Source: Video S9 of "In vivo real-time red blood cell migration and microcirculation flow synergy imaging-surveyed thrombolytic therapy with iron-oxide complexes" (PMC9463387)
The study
The authors induce a thrombus in a leg vessel of living, anaesthetised ICR mice with filter paper soaked in ferric chloride, and follow clotting and drug treatment with label-free capillary microscopy (CM) and laser speckle flow imaging.

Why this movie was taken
It belongs to the urokinase-only series, filmed before treatment and at set times after injection of the clot-dissolving drug into the tail vein. This one is CM, 1 hour after injection. A single greyscale panel shows tissue of the operated leg under 420 nm light with crossed polarizers to cut surface glare. There is no dye: contrast comes from light absorption by red blood cells, so blood appears dark. The camera records at 60 frames per second; the movie's playback speed is not stated. No clock or scale bar is visible in the frames supplied, and the field of view differs between the first and last frames.

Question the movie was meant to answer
1 hour after urokinase, is there any red blood cell movement in the vessels in view, and if so, where and how?

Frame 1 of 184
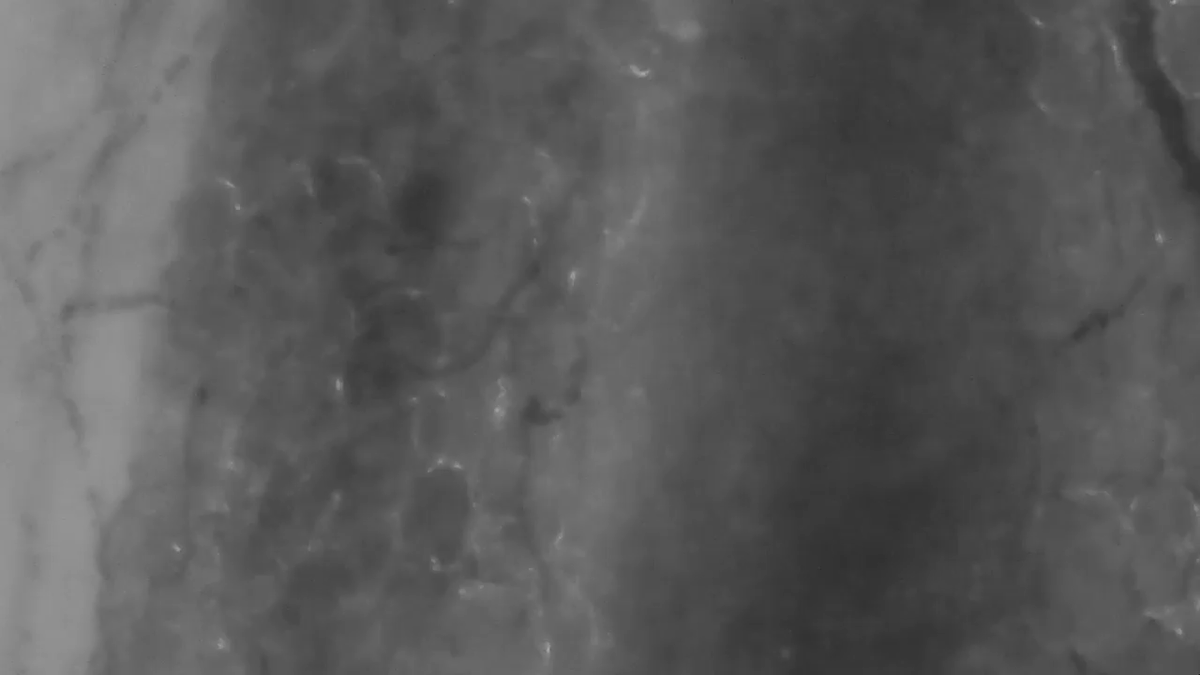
This is the microcirculation of a living mouse leg, where haemoglobin absorbs strongly at 420 nm and red cells act as their own contrast. Normally, arterioles feed capillaries that red cells pass through nearly in single file, separated by plasma, before venules collect them. Ferric chloride injures the vessel wall, and in other work this triggers platelet adhesion and a fibrin mesh that traps red cells. Urokinase converts plasminogen to plasmin, which cuts that fibrin. The test is whether red cells move again after one hour.

Fine vessels branch through the pale tissue on one side, and their red cell columns look broken into short segments. These breaks could be plasma gaps in sparse or stalled blood, or places where the vessel dips out of focus. The broad, diffuse dark band is probably the large leg vessel, lying deep and full of red cells, though muscle could also look this way. A well-defined vessel beyond it is continuously dark, so it is densely filled. The rounded, bright-rimmed bodies between are probably fat cells.

Blood is therefore still present in several vessels, but one frame cannot separate flowing from clotted or stagnant blood. The segmented columns are the best places to look for movement.

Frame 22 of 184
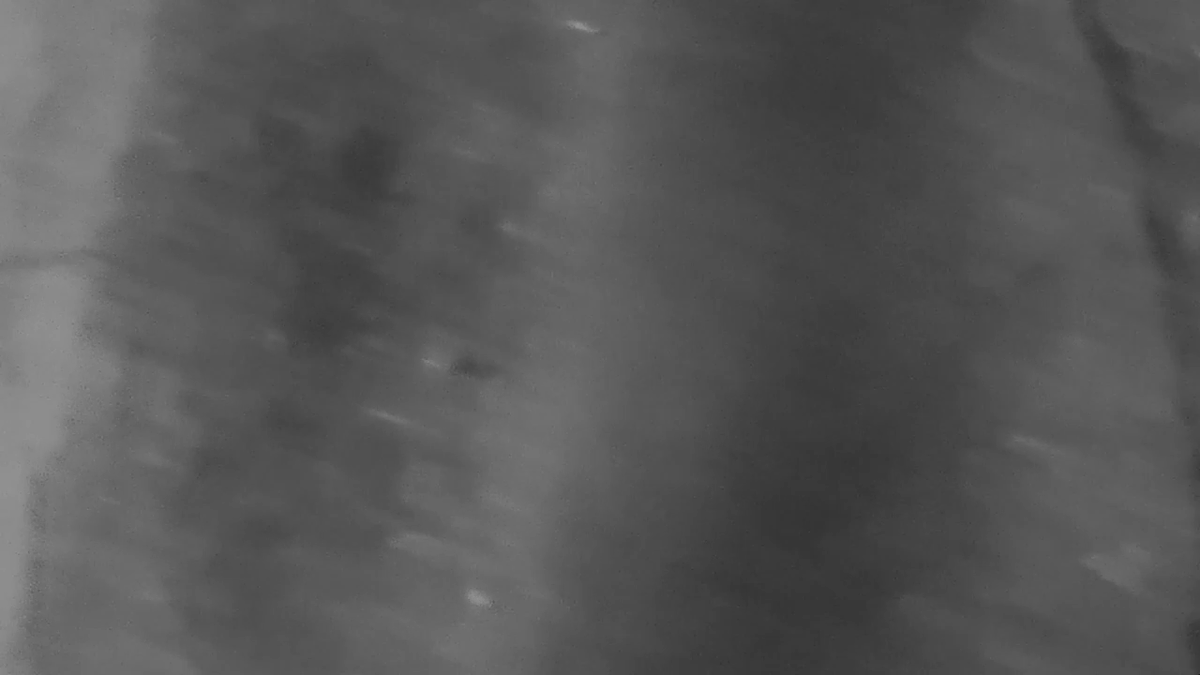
The red cells in the broken columns do not advance before the view jerks. Through most of the interval the tissue drifts slowly as one piece, by about a fiftieth of the view's width, and the columns in the pale tissue, as well as the short dark vessel near the well-defined one, keep the same pattern relative to their surroundings. In another leg recorded by the same group before drug treatment, similar broken columns visibly stream along their capillaries within as many frames. Blood moving like that would have been seen here, so stalled cells, or breaks made by focus, are favoured over moving plasma gaps. A uniformly packed column could still flow without visible change.

Tissue, fat cells and vessels then shift abruptly together in the direction opposite to the drift, smearing fine detail. This is bulk motion. In other recordings from this study the view also travels along the leg, so an operator moving the stage or leg is the likeliest cause, although a breath or twitch cannot be excluded. The streaks are therefore not red cell flow. The well-defined vessel remains dark, so it still holds blood, but its flow cannot be judged during the jerk.

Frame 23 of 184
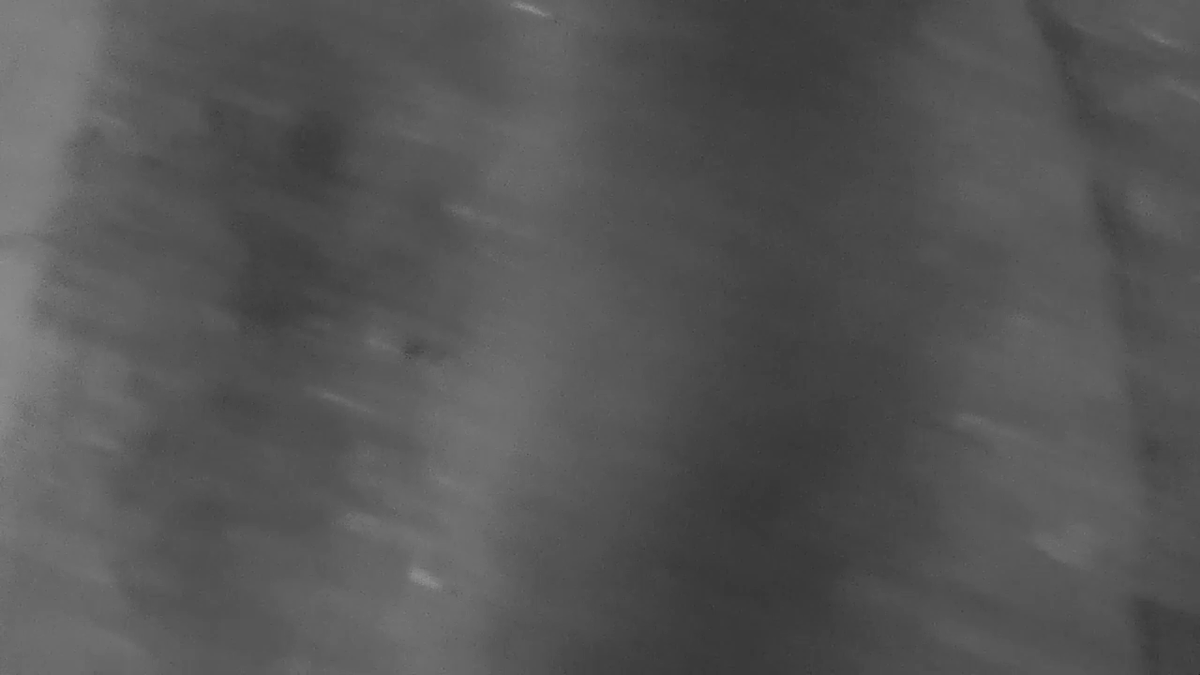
The leg is still being carried sideways across the view as one nearly rigid piece, so this interval gives no evidence of red cell flow. The well-defined vessel, the short dark vessel, the bright spots beside it and the pale tissue edge all move by nearly the same distance in the same direction. The smeared streaks lie along that path, not along the vessels. The lack of obvious stretching or narrowing argues against contraction of the tissue in view and fits repositioning of the leg or stage, though movement passed on from elsewhere in the body is possible.

The shift also brings more of the well-defined vessel into view. Its red cell column looks dark in its upper part, fades lower down, and then becomes abruptly dark again, with a weaker dark patch spreading beside this lowest part. The paler stretch could hold fewer red cells or lie under covering tissue. Blur hides any finer cell-plasma boundaries, and whether the blood is moving or stalled remains open.

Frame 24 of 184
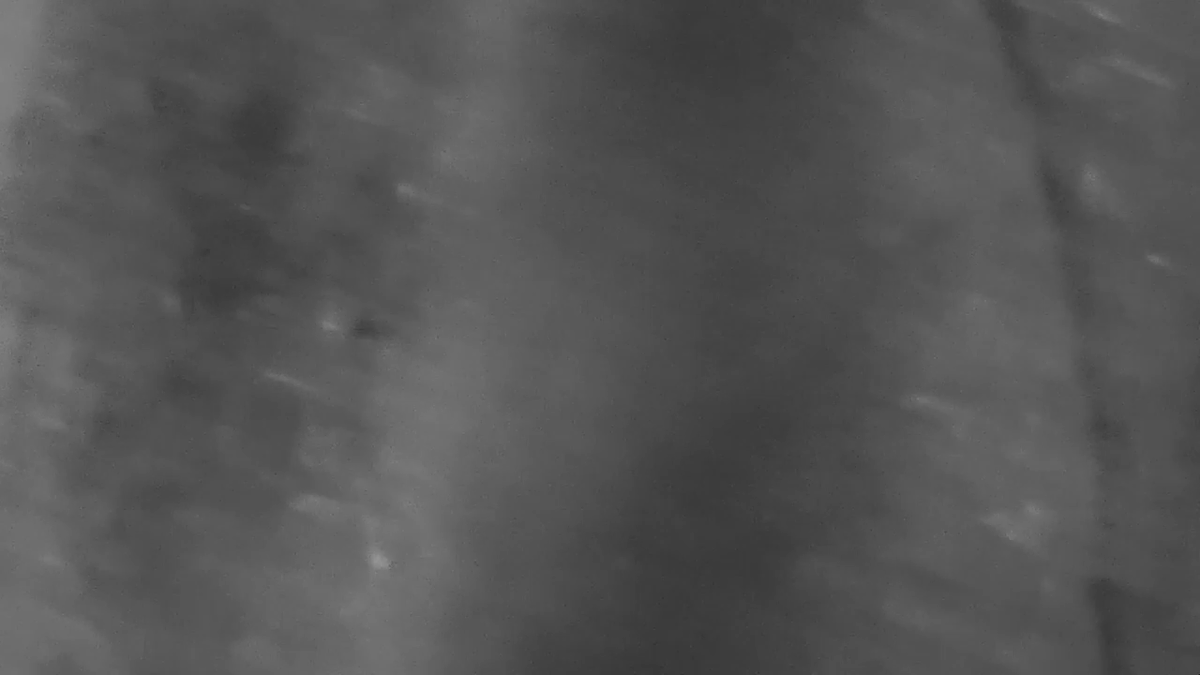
The leg is still being carried the same way as one piece, and no red cell movement can be separated from that displacement. The well-defined vessel, the large dark patches and the bright spots all shift by about the same amount in the same direction, again across the vessels rather than along them. The step is nearly as large as the last one, and nothing has reversed as it would if the leg were recoiling from a breath or twitch.

The well-defined vessel has not emptied, but its red cells do not look equally dense along its length: the dark upper column gives way to a paler stretch with one small dark thickening, then to an abruptly dark column below. The tissue just beside that lower column is darker too, though less so than the vessel. A change that reaches past the vessel wall suggests overlying or deeper tissue at least as much as a change in red cell packing. The pale tissue with the broken columns has almost left view, taking the best site for judging capillary flow with it.

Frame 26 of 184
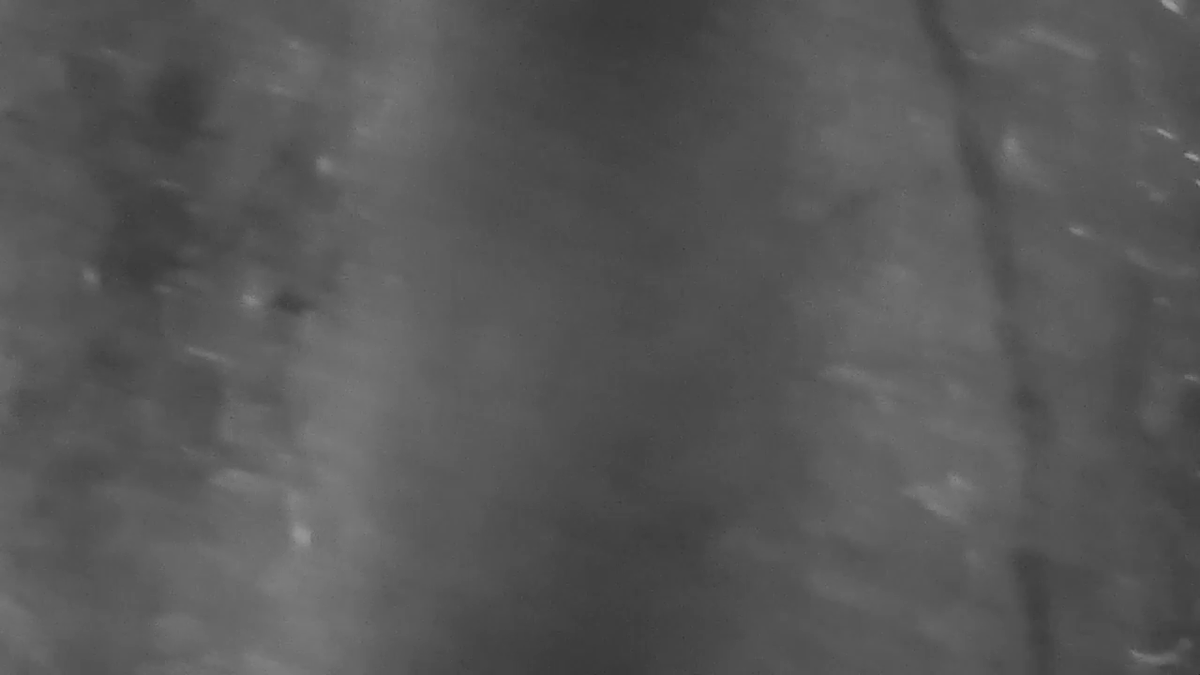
The leg is still being carried the same way as one piece, with no red cell movement separable from it. Tissue on both sides of the broad dark band shifts by nearly the same amount, so there is little sign of local contraction. The travel is uneven, with a smaller step followed by a larger one, as hand-guided movement or unevenly timed frames would give.

The well-defined vessel still holds red cells. The small dark thickening on its lower half travels with the surrounding tissue rather than along the vessel, and so does the abrupt start of the dark column below it. The thickening is probably a branch point, bend or stationary cell cluster, not a passing group of cells. That says little about flow elsewhere in the lumen.

With less smear, the short dark vessel seen since the start reappears as a faint oblique line between the broad band and the well-defined vessel, possibly a small tributary or feeder. A softer dark strip beyond the well-defined vessel could be a deeper vessel or muscle. The pale tissue with the broken columns is now out of view.

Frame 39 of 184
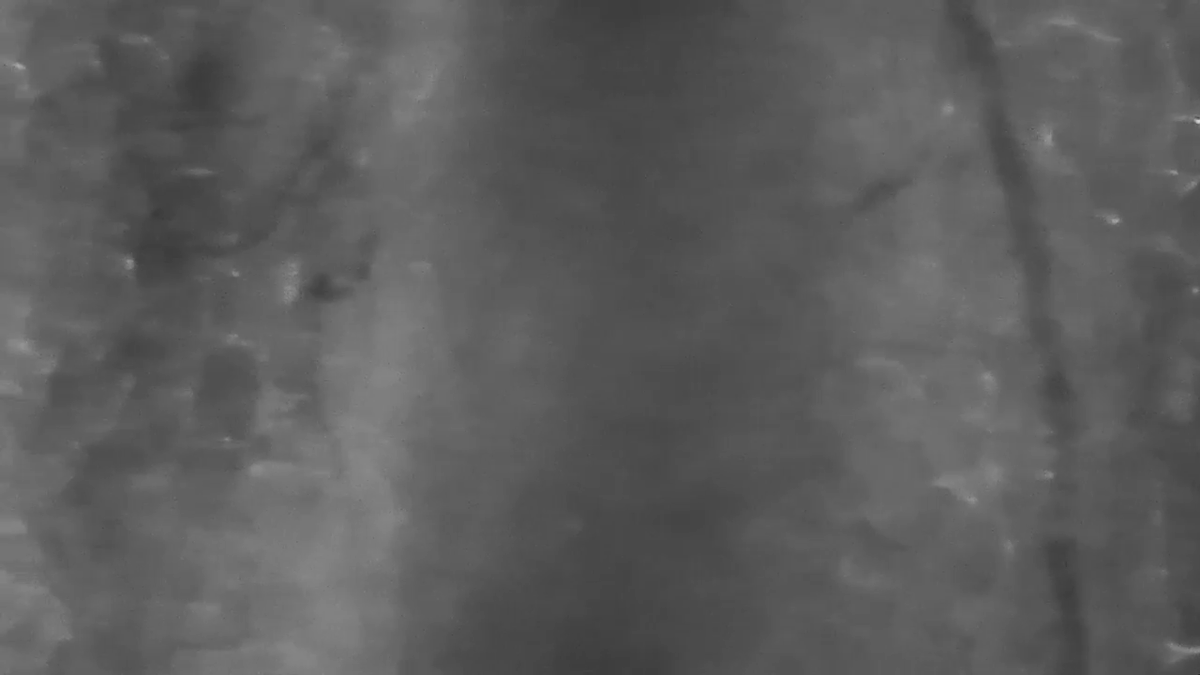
The leg's sideways travel slows and then turns back, and in the slow part the red cell columns show no advance. The fine oblique vessel beside the well-defined one keeps the same dark segments and gaps. The well-defined vessel keeps its thickening and, below it, the abrupt edge where a paler stretch meets a dark column. Moving blood should carry a cell-plasma boundary along the lumen, but this edge stays put relative to the tissue. A weaker step in tone continues past the vessel wall at the same level, so paler tissue covering the vessel now looks likelier than the end of a stalled red cell column. Fast or evenly packed flow could still be missed, and part of the apparent pause is one image repeated, which adds no evidence.

With the tissue sharp, a curved vessel and a kinked one appear among bright-rimmed, probably fat, cells; both hold red cells and neither visibly fills or empties. Only about a quarter of the sideways travel has been undone so far, which fits repositioning with correction at least as well as a breath or twitch.

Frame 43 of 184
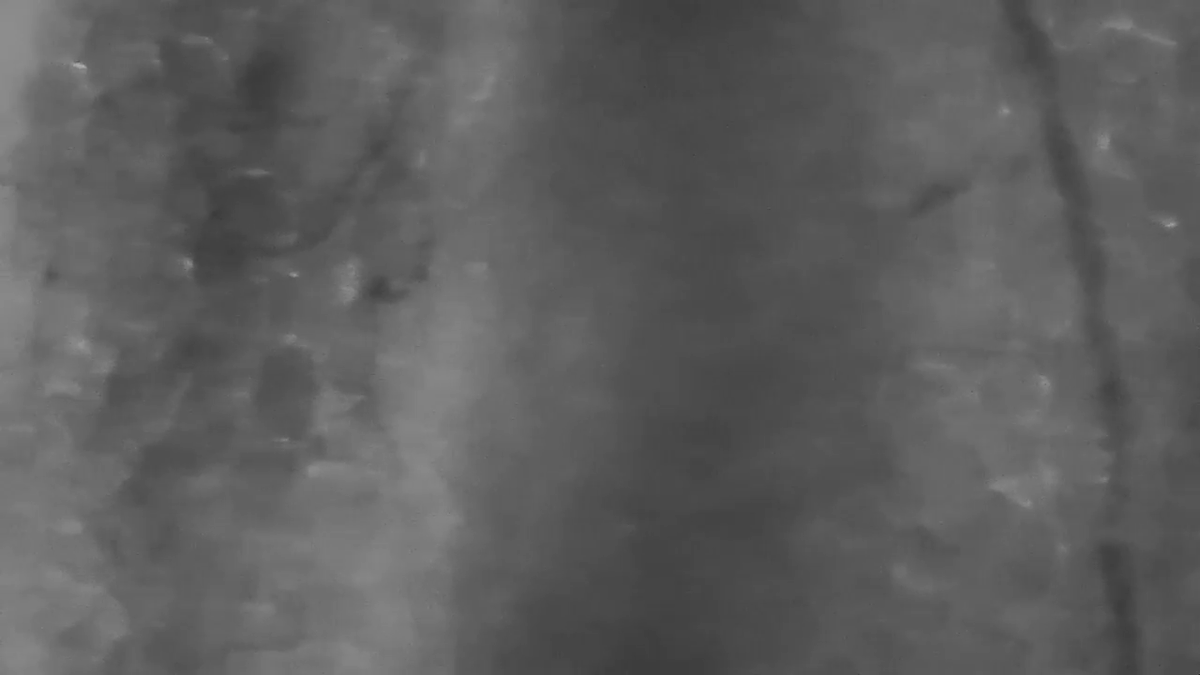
The leg keeps returning the way it came, and the red cell columns ride with the tissue rather than moving along their vessels. The abrupt edge in the well-defined vessel stays almost the same distance from nearby bright spots. The segments of the oblique vessel, the curved vessel and the dark clump in the kinked vessel also keep their shapes and spacing. This strengthens the case that the edge is a fixed boundary in stalled blood or a place where tissue covers the vessel. A passing plasma gap is now less likely, although fast or evenly packed flow could still go unseen.

The return slows and then speeds up again, rather than settling smoothly. Simple elastic recoil after one twitch therefore fits less well; overlapping breaths, renewed muscle activity or handling could each produce it. A paler tissue edge is coming back into view beyond the fat cells, perhaps the region with the broken capillary columns, but its vessels cannot yet be judged.

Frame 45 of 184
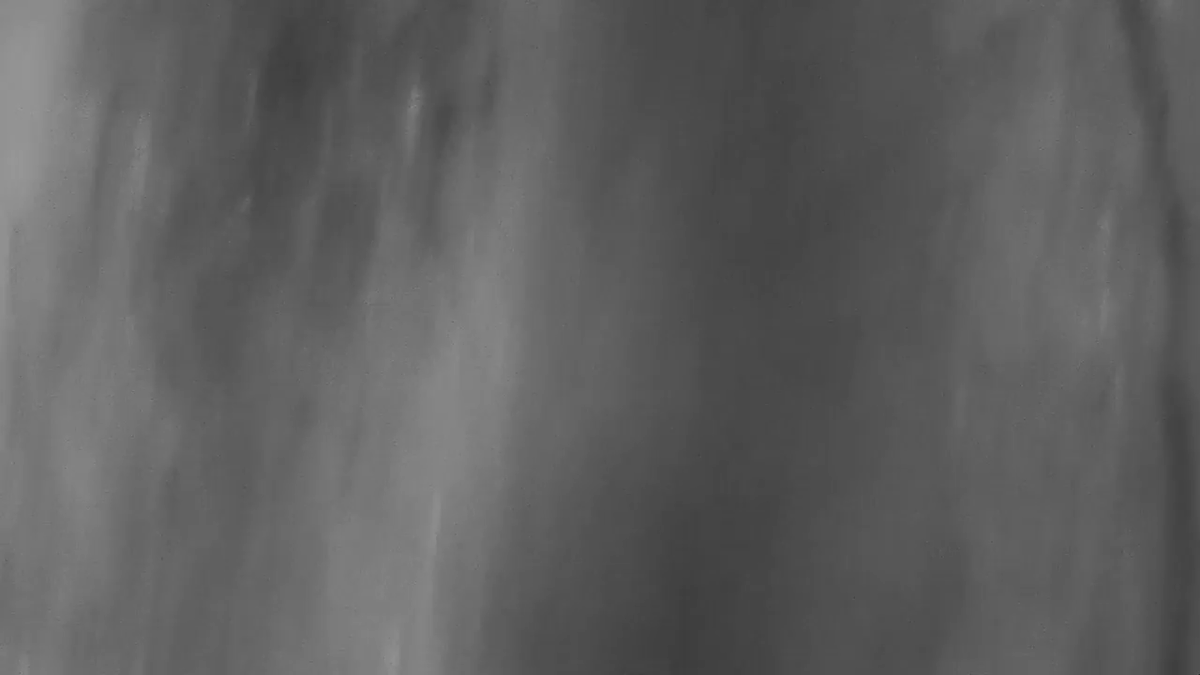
The leg veers off its return path and is now carried mainly lengthwise, nearly parallel to the well-defined vessel, so bulk motion could be mistaken here for blood flow. The streaks follow the vessel's axis, but fat cells and tissue outside any vessel are smeared the same way. The dark clump of the kinked vessel and the large dark oval among the fat cells shift by nearly equal amounts, first slightly sideways and then much farther lengthwise.

The abrupt edge in the well-defined vessel, still faintly traceable, moves about as far as this tissue. Red cells slipping along the lumen should have shifted it relative to the tissue, so a fixed boundary remains the better reading, though blur would hide a small slip and evenly packed flow is untested.

The leg crosses more than a fifth of the view's height in one frame, along its own length. That fits an operator moving the view along the leg better than a breath or twitch; in other recordings from this study the view also travels lengthwise.

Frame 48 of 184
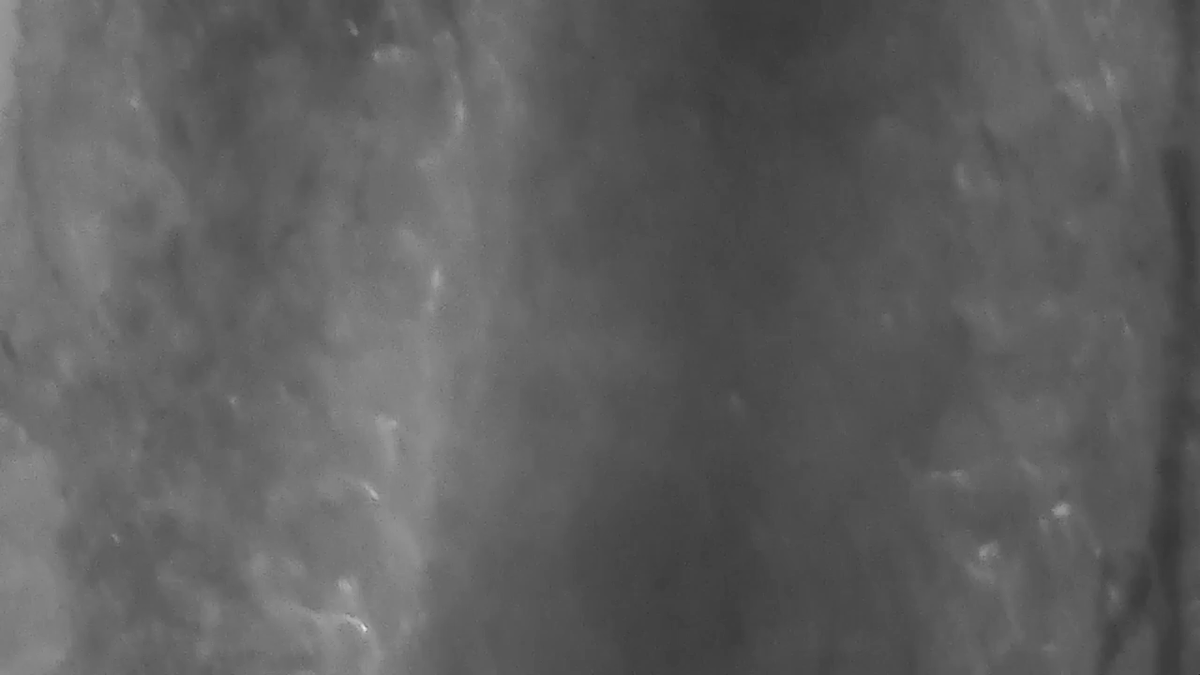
The leg slows after its lengthwise surge, still travelling as one piece, and no red cell movement separates from that travel. The rims of the probable fat cells shift far in the first two steps and much less in the last, becoming sharp again as they slow. Movement this long, over about a third of the view's height, fits deliberate scanning along the leg better than a twitch.

The well-defined vessel again shows its abrupt edge, with a dark column below a paler stretch. Over the interval, this edge moves about as far as the neighbouring tissue, so it survives the lengthwise surge as a fixed feature: either a boundary in stalled blood or, as the tone step beside the vessel suggested, a place where tissue covers it. Evenly packed flow in the dark column would still leave no trace.

The displacement exposes a lower stretch of this vessel, where a short, dark oblique branch seems to join or pass beneath it. This branch also holds red cells, and its flow can be judged only once the view stays still.

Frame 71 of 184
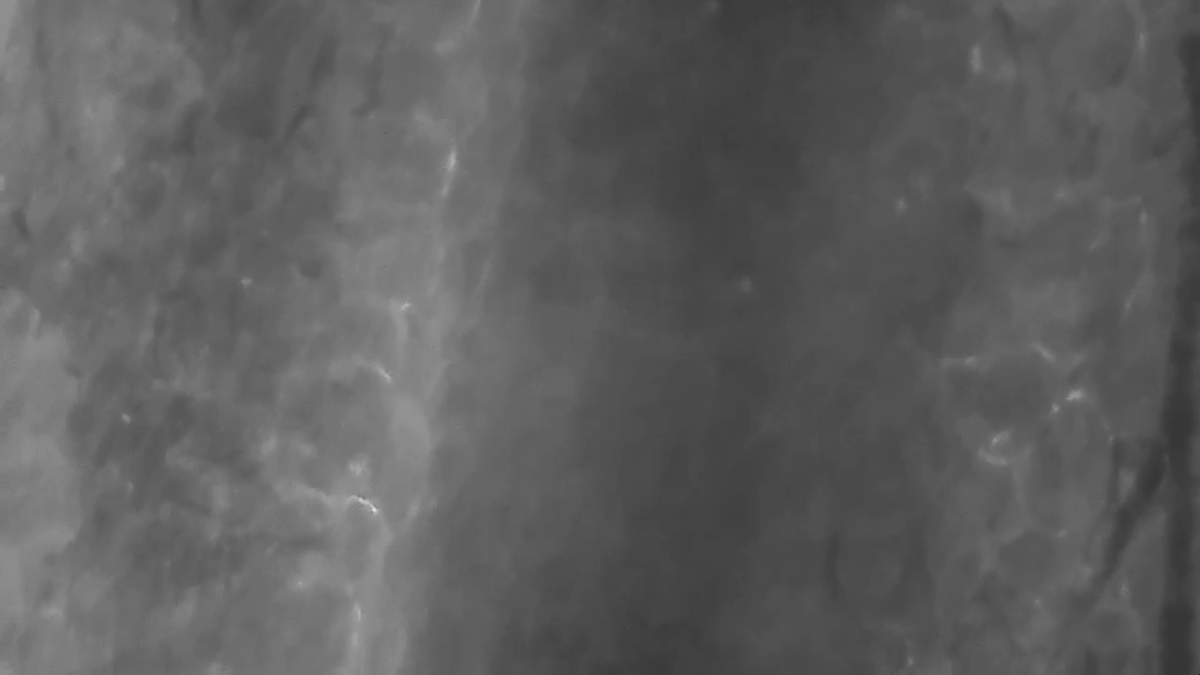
The leg continues lengthwise in the same direction, surging early and then advancing in smaller, uneven steps with only slight sideways wobble. Its apparent halts, at the start and again midway, are single images repeated, so they do not show the tissue resting. A continued scan along the leg fits best, though slow settling of the tissue could contribute.

The red cells still show no movement of their own. The abrupt edge in the well-defined vessel travels almost exactly as far as the bright spots among the fat cells, as does a short dark segment in the pale tissue on the opposite side. These boundaries have now kept their places through slow, sharply seen travel, which makes slip hidden by blur less likely.

The oblique branch now appears to meet the well-defined vessel, tapering away from it, with a short side limb. It stays densely filled, with no plasma gap passing through. That fits stalled blood, but evenly packed flow would look the same.

